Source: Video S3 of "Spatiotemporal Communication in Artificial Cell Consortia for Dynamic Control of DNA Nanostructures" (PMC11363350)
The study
The authors build giant unilamellar lipid vesicles (GUVs; no living cells) that act as enzyme-loaded senders or DNA-loaded receivers, and test whether pH signals from senders affect the DNA in receivers.

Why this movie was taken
It tests a three-population mixture with equal proportions of two opposing senders. Green membranes: senders loaded with urease, which makes ammonia (base) from urea. Red membranes: senders loaded with acetylcholinesterase, which makes acid from acetylcholine. Receivers have a filled lumen containing a pH-responsive DNA switch labelled with Cy3 (shown red) and Cy5 (shown blue), a FRET pair: pink overlay means duplex DNA (basic pH, high Cy3/Cy5); blue means triplex DNA (acidic pH, low Cy3/Cy5). The mixture is set at pH 9, then urea and acetylcholine are added together (20 and 5 mM in the text for this mixture). Confocal, single merged panel; printed clock 2 to 42 min, 9 frames, so about 5 min apart if evenly spaced. Whether clock zero is substrate addition is not stated. Scale bar 10 µm.

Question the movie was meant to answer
Does the colour of the receivers change over time when both senders have substrate, and if so, how and when?

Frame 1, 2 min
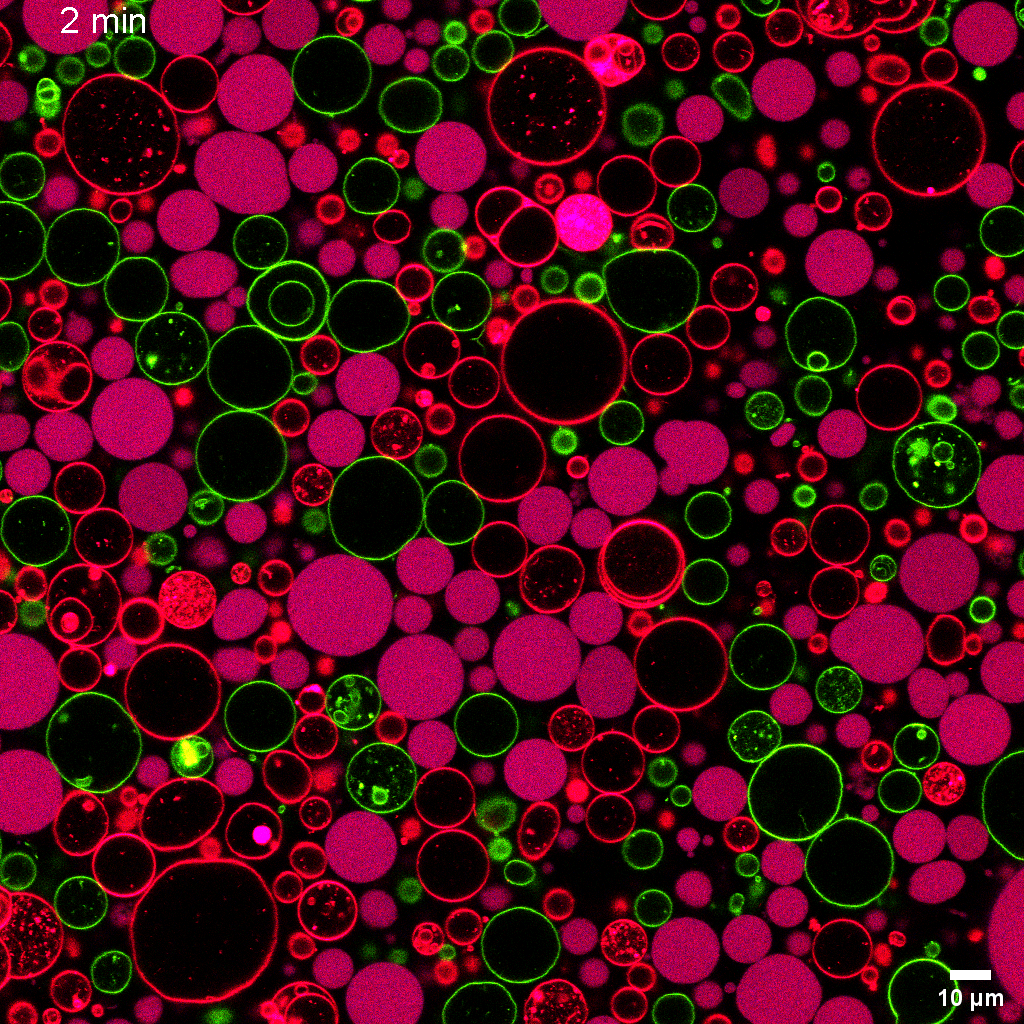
This is a community of cell-sized lipid vesicles with no living cells, in which two enzyme-loaded senders compete to set the pH read by DNA-loaded receivers. Urease senders hydrolyse urea to ammonia, which takes up protons, while acetylcholinesterase senders split acetylcholine into choline and acetic acid, which releases them. Ammonia and undissociated acetic acid cross lipid bilayers readily, so both signals can probably spread between neighbours. In pH-sensitive triplex switches generally, acid protonates cytosines and lets a third strand fold onto the duplex; here, folding raises energy transfer from Cy3 to Cy5, and base reverses it.

The experiment asks which sender wins, and when. Acetylcholinesterase generally works well at alkaline pH and urease nearer neutral, so acid might lead first, but that is only a prediction.

At 2 min the receivers are still in the basic, duplex state: Cy3 is strong relative to Cy5 throughout their lumens, as expected from the pH 9 start. Receivers touching either sender type look alike, so no local pH gradient is evident. A few much brighter vesicles saturate the Cy3 signal, so their DNA state cannot be read; they could be overloaded receivers or clumped membrane dye. Both sender types are intermixed among the receivers, with mostly intact membranes. Any enzymatic output so far has not visibly switched the DNA.

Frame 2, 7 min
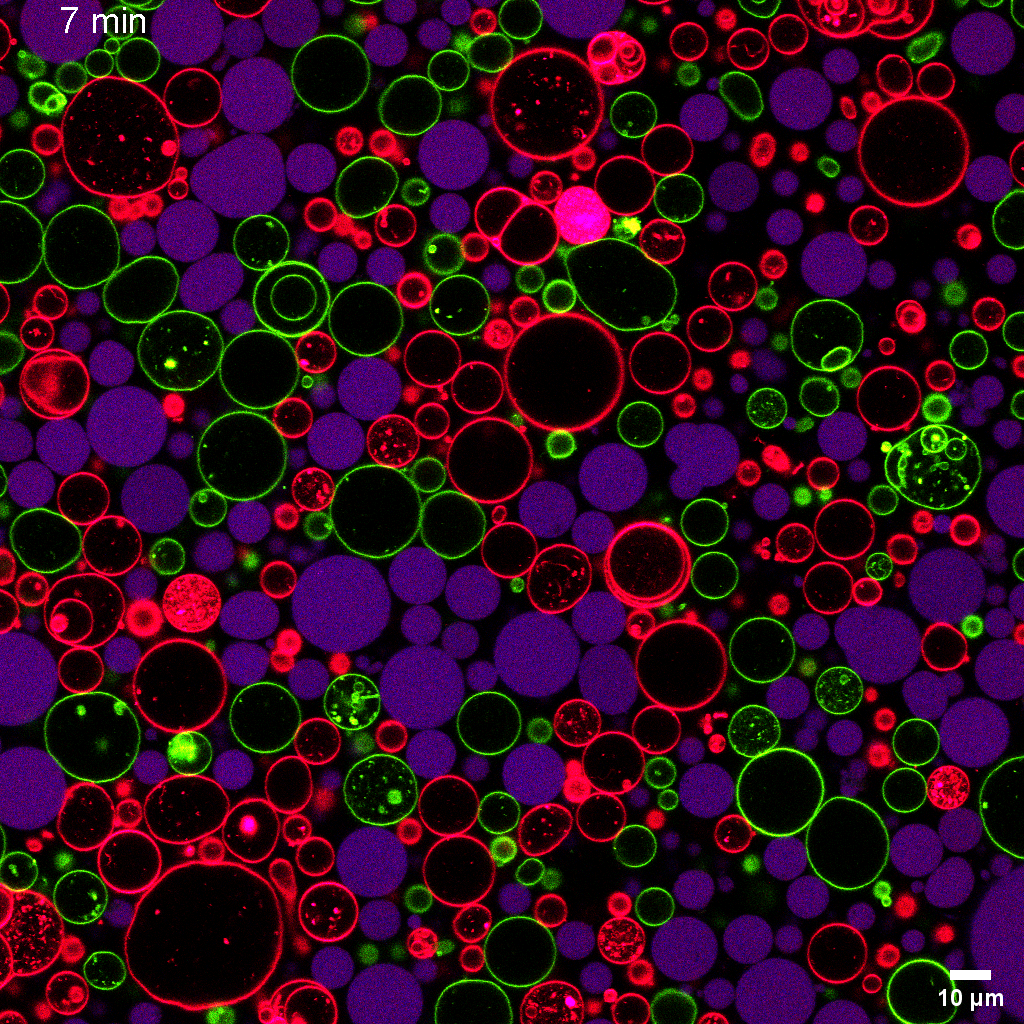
The acid signal has won the opening phase: between 2 and 7 min, receivers across the field moved from the duplex toward the triplex state. Their displayed Cy3/Cy5 ratio fell about 3.4-fold, Cy3 dropping by roughly 60% while Cy5 rose by about a third. Opposite changes in the two dyes are what greater energy transfer in folded DNA predicts, and Cy3 bleaching alone would not brighten Cy5. This fits acetylcholinesterase releasing acid faster than urease supplies base, as predicted. Urease may also have little leverage here, because near pH 9 much of its ammonia stays unprotonated and so takes up few protons.

Receivers touching urease senders have switched as fully as those beside acetylcholinesterase senders, so the DNA is reading a shared pH. Small molecules should diffuse across this roughly 250 µm field in well under a minute, so any local gradient would probably have levelled before this frame.

The brightest Cy3/Cy5-like vesicle shows no visible switch. Its Cy3 is saturated and cannot report a fall, but its Cy5 also fails to rise as it does in the receivers, so it may hold aggregated, unresponsive material or membrane dye.

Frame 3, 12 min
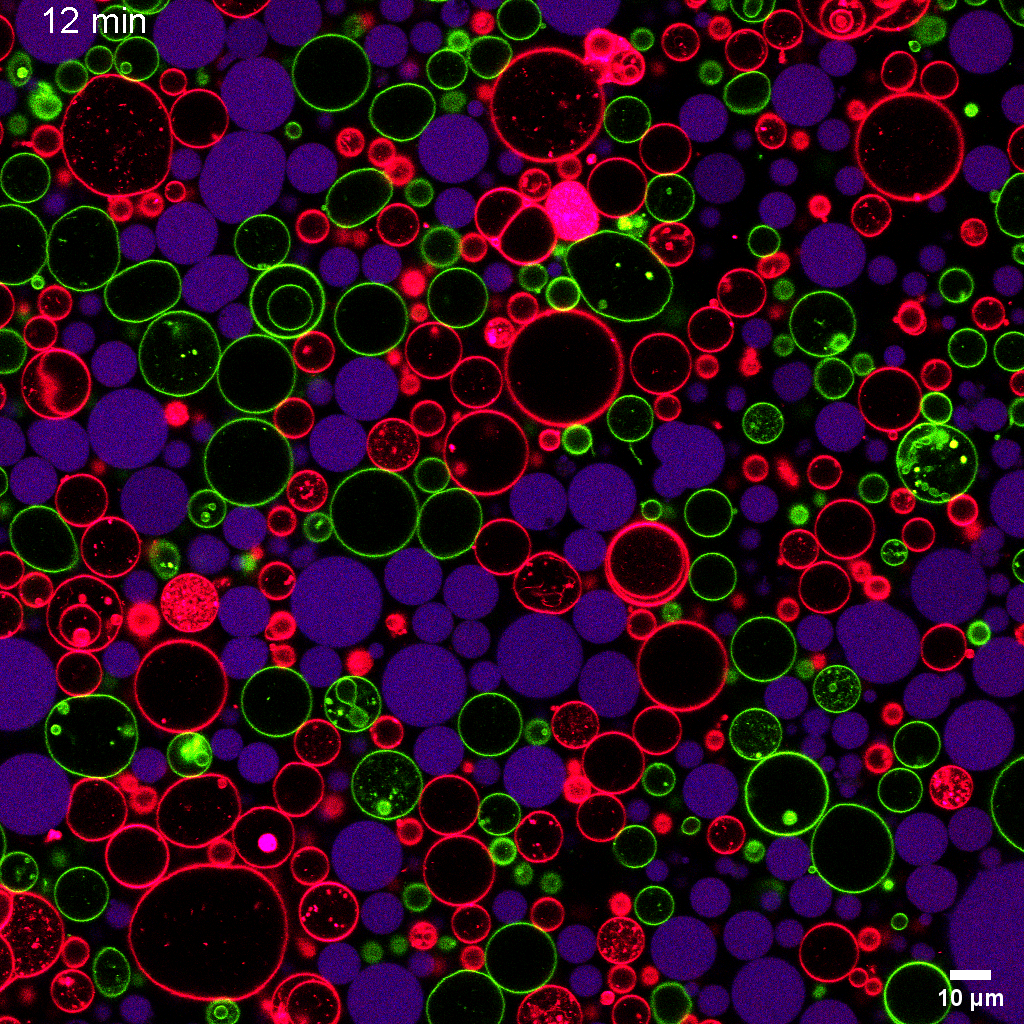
The acid signal still dominates, but the switching has slowed sharply. Receivers move only slightly further toward the triplex state, with Cy3 a little weaker relative to Cy5 than at 7 min, a much smaller step than the one before. The shift is again similar in receivers beside either sender, so they still appear to read a shared pH.

Three things could explain the slowdown, and this movie cannot yet separate them. Most of the DNA may already be folded, so further acid barely registers. Acetylcholinesterase may be losing pace as its substrate runs down and the pH falls from its alkaline optimum. Or urease may be starting to offset it, since at lower pH more of its ammonia takes up protons.

If the stated doses apply, the base side has the larger reserve: 20 mM urea can yield up to 40 mM ammonia, against 5 mM acetic acid from acetylcholine. A later return to duplex is therefore plausible, but none is visible yet.

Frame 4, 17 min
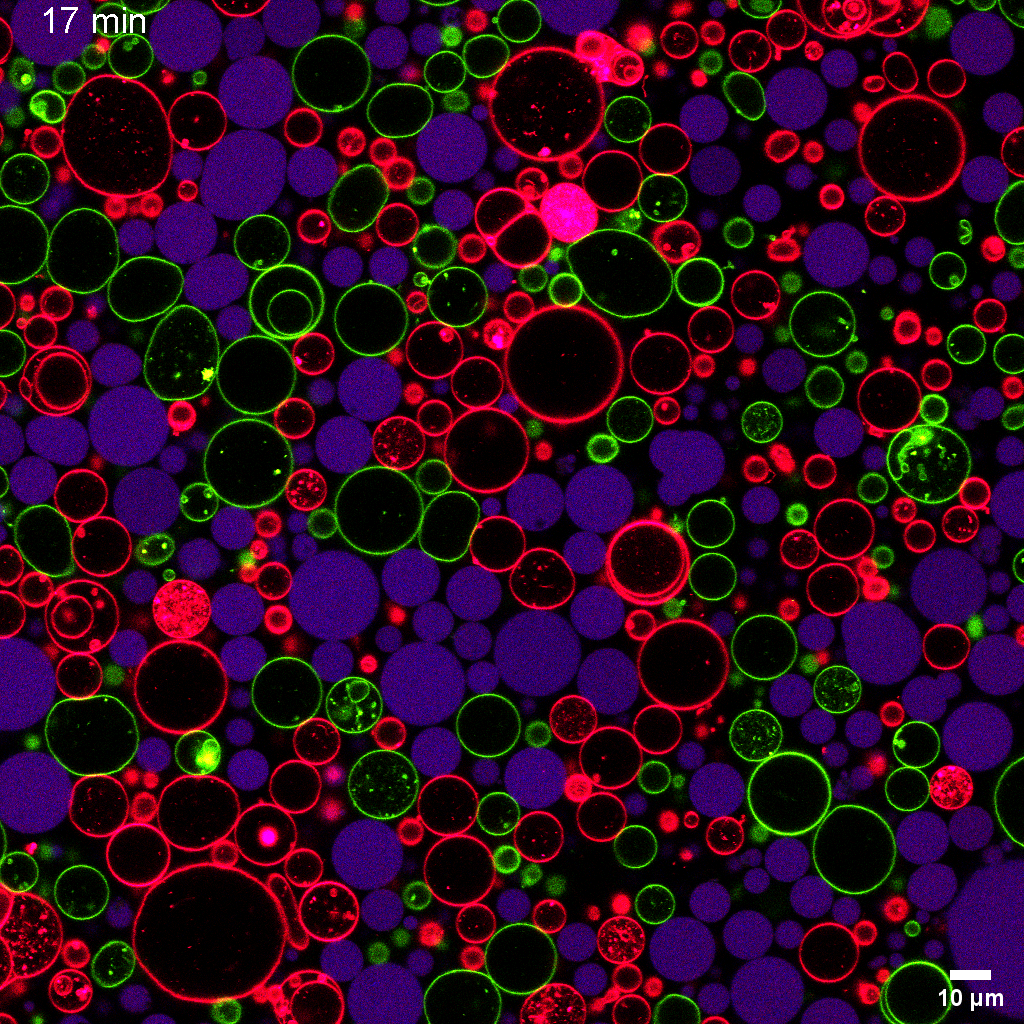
The receivers have reached a plateau on the acidic side: between 12 and 17 min their Cy3 signal relative to Cy5 changes little if at all, and the DNA stays mostly triplex. There is still no difference between receivers touching urease senders and those touching acetylcholinesterase senders, so the shared-pH reading holds.

A steady reporter does not mean the enzymes are idle. Acid and base production may now nearly cancel, or pH may still be moving within a range where the switch is already almost fully folded and cannot report it. Acetylcholine may also be running low. The plateau does weaken Cy3 bleaching as the main cause of the early drop, since repeated imaging should have kept eroding Cy3.

Receivers and senders mostly keep their shapes and separate contents, with only small shifts among neighbours, so leakage or mixing is not needed to explain the response. Urease has not yet visibly pulled the DNA back toward duplex.

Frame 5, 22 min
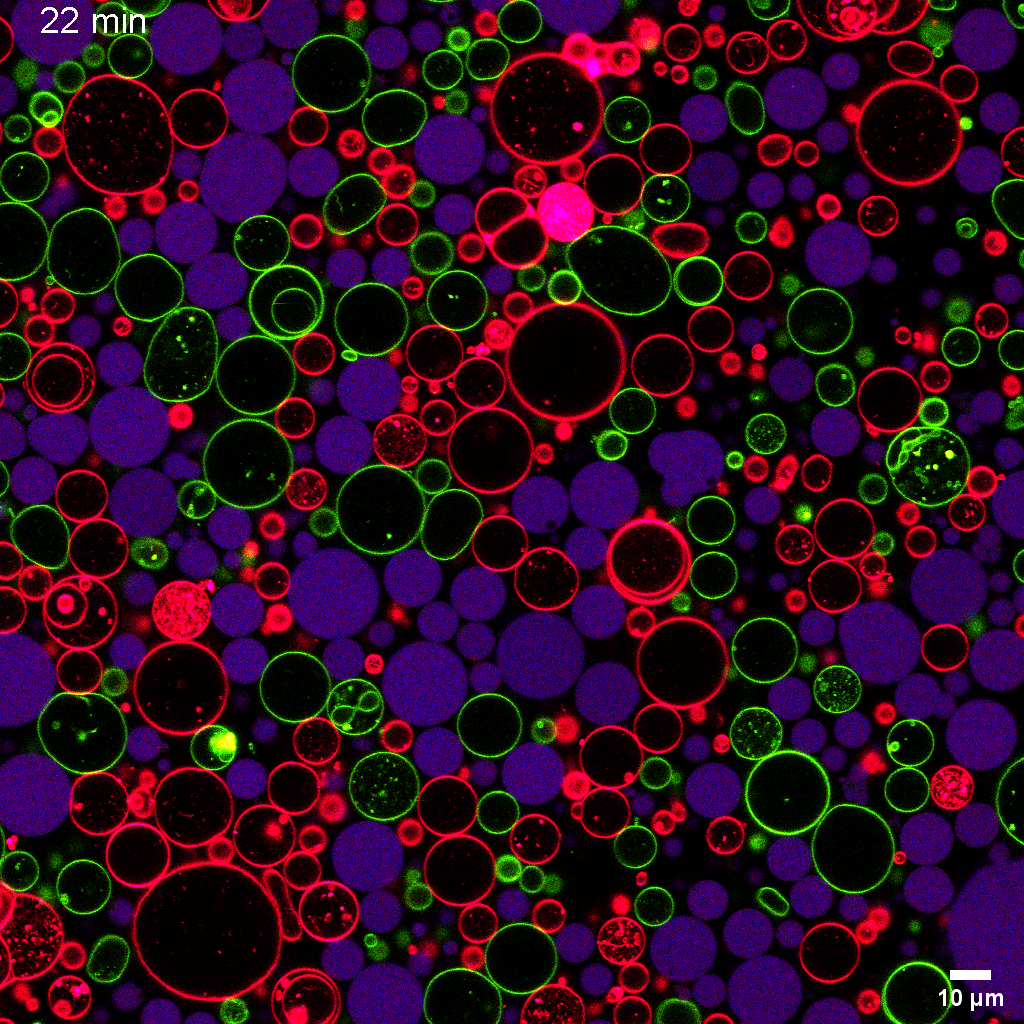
The first sign of the base signal appears between 17 and 22 min: the receivers stay in the acidic, triplex state, but the long fall in Cy3 relative to Cy5 has turned into a small rise. The step is only about 6% of the ratio, far too little to call a switch, yet nearly every receiver that could be followed shows it, so it is unlikely to be noise. Receivers touching urease senders are no further along than those beside acetylcholinesterase senders, so the DNA still reads a shared pH.

Net acidification has therefore probably stopped, and a little of the DNA is starting to unfold. If urease is gaining, perhaps because acetylcholine is running low while urea remains, its ammonia must first neutralise the accumulated acetic acid and any buffer. The pH could climb for some time before most triplexes open. In other urease-loaded vesicles, too, the pH rises slowly before it switches, and the delay lengthens with more acid (PMC9007528). A balance between the two senders just past the acid minimum would also fit this frame.

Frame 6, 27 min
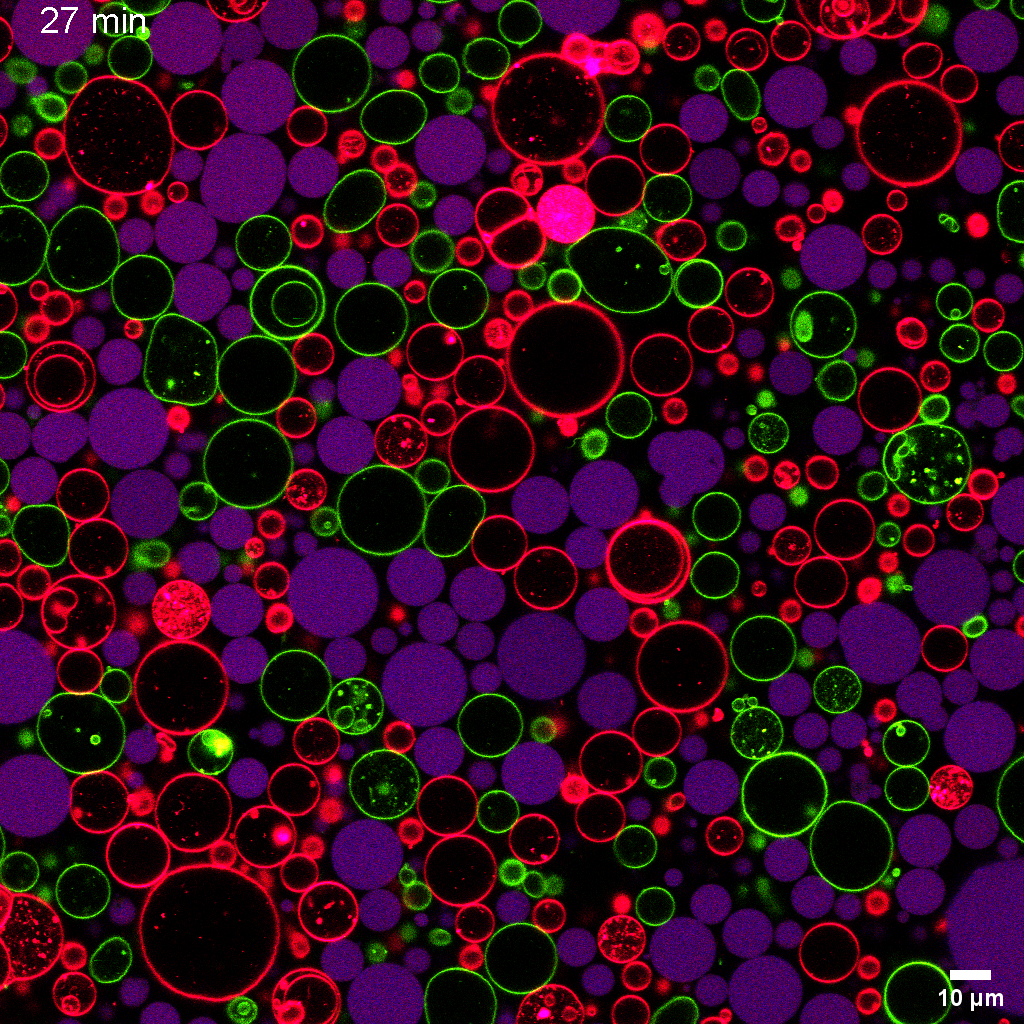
The base signal is now gaining: between 22 and 27 min, receivers across the field move further back from triplex toward duplex, with Cy3 rising clearly relative to Cy5. This continues the small rise already seen by 22 min and favours urease overtaking acid production rather than a lasting balance. Probably acetylcholine is nearly spent while urea remains, so ammonia has neutralised enough acid to bring the pH back into the switch's responsive range. The return is partial, with Cy3 still well below its 2 min level.

Receivers beside acetylcholinesterase senders recover along with those beside urease senders, so the DNA still reports a shared pH rather than its nearest neighbour's.

Recovering Cy3 argues further against Cy3 bleaching as the cause of the early drop. Cy5 bleaching could also raise Cy3 by removing its energy acceptor, but that would more likely appear as a gradual drift than as a rise after a plateau.

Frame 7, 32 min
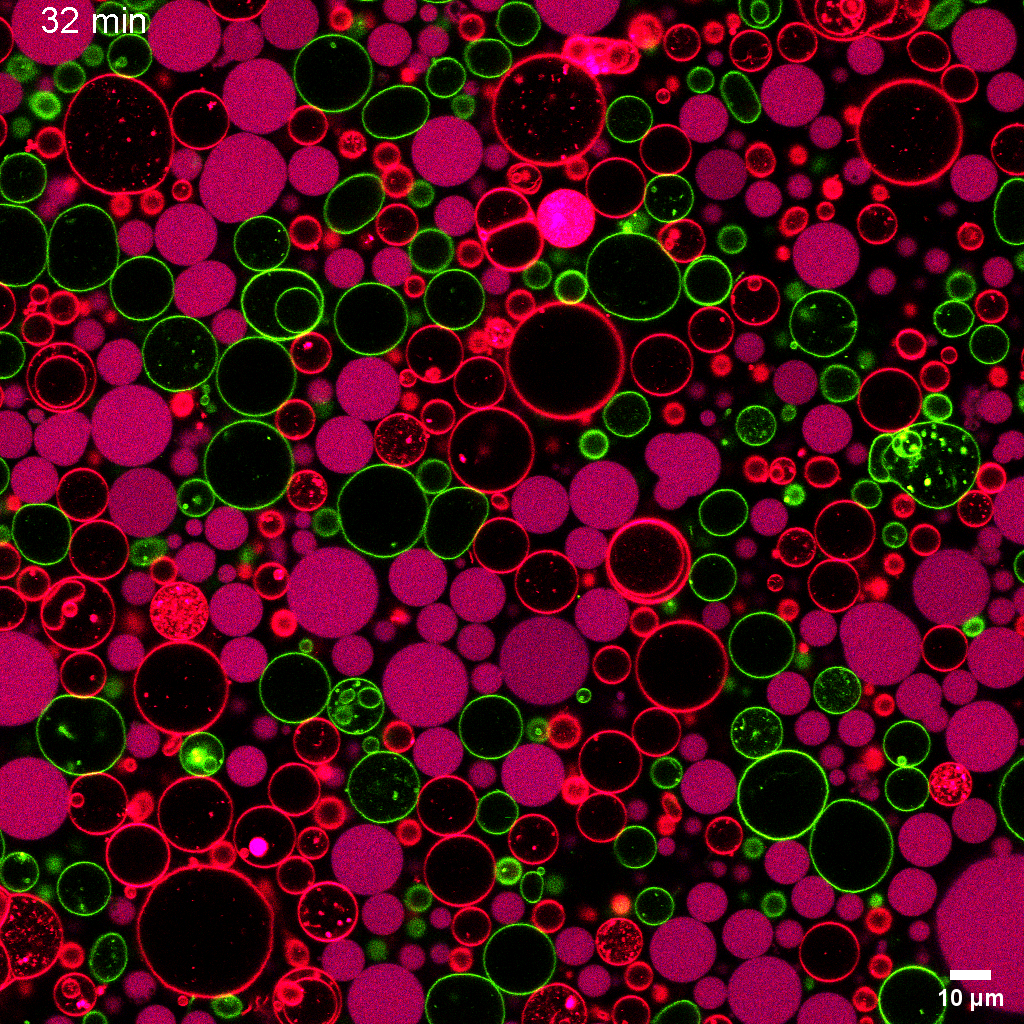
Urease has now clearly taken over: between 27 and 32 min, receivers across the field swing strongly back toward the duplex state, the largest step of the recovery so far. Their lumens more than double in Cy3 as Cy5 falls by about a fifth, the opposite changes expected when triplexes open and energy transfer falls.

The jump need not mean a sudden burst of ammonia. Triplex folding is generally cooperative, so a steady pH rise crossing the switch's midpoint would open most of the DNA quickly. Spent acetylcholine and largely neutralised acetic acid would probably steepen the rise. Urease itself also works fastest near pH 7 (PMC9007528), so if the medium had fallen below neutral, ammonia output would accelerate on the way back up. Cy5 bleaching is a poor fit for so abrupt a change.

The receivers switch together. A few look dimmer than their neighbours, but both dyes are reduced in proportion, so their DNA has opened just as far and they probably carry less of it or are cut at a different focus. Such synchrony supports a shared pH; in other urease-loaded vesicles, fast ammonia exchange likewise makes vesicles of different size and enzyme load switch at the same time (PMC9007528).

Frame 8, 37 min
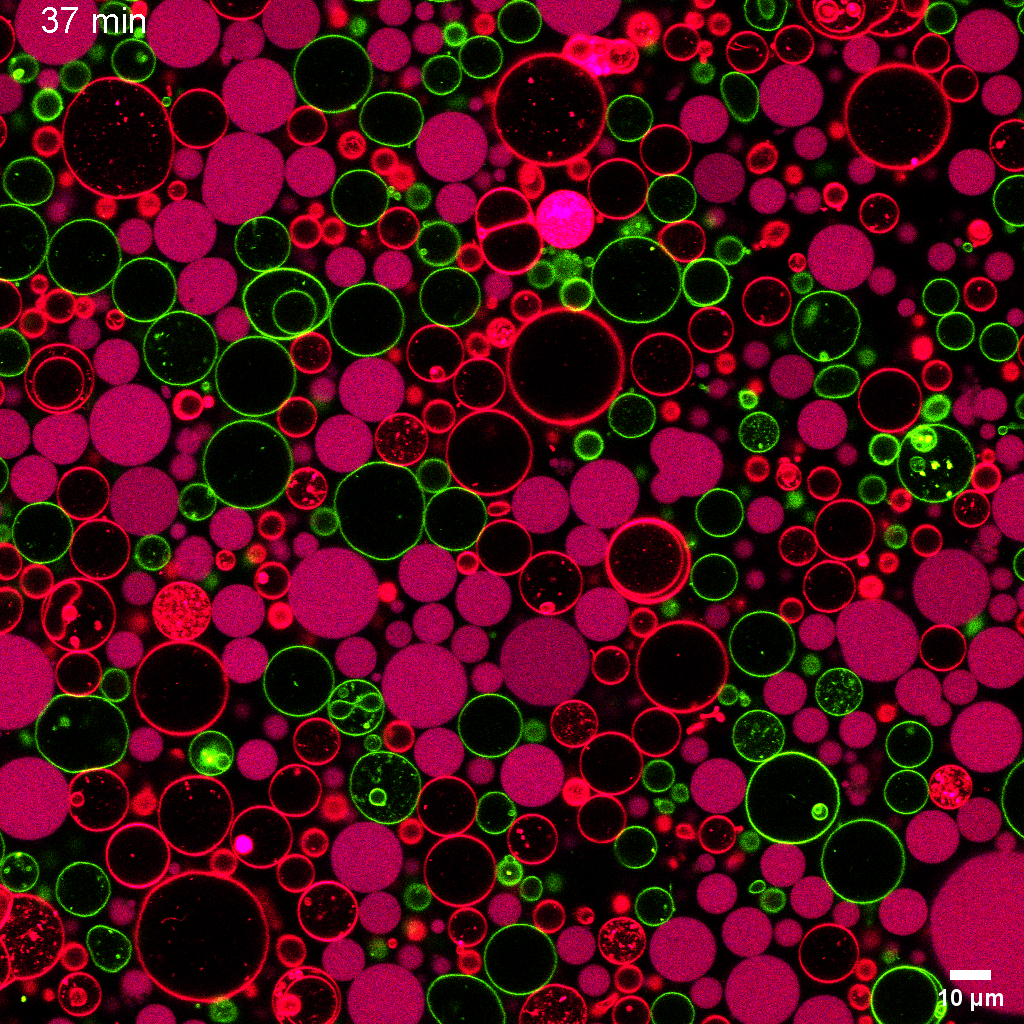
Urease keeps the upper hand, but the visible recovery is slowing: between 32 and 37 min, receivers gain a little more Cy3 relative to Cy5, a much smaller step than the one before. Most of the DNA that can respond has probably already reopened to duplex, so the switch is nearing its basic limit and further ammonia barely registers. Base production may also be easing, since urease generally works less well at alkaline pH and ammonia near its pKa of about 9.2 buffers further rise. The reporter cannot separate these.

The dimmer receivers take the same small step and keep the same Cy3/Cy5 ratio as their neighbours, so their lower brightness reflects less visible DNA rather than delayed switching. Receivers beside either sender type still respond alike, so the outside pH still appears shared.

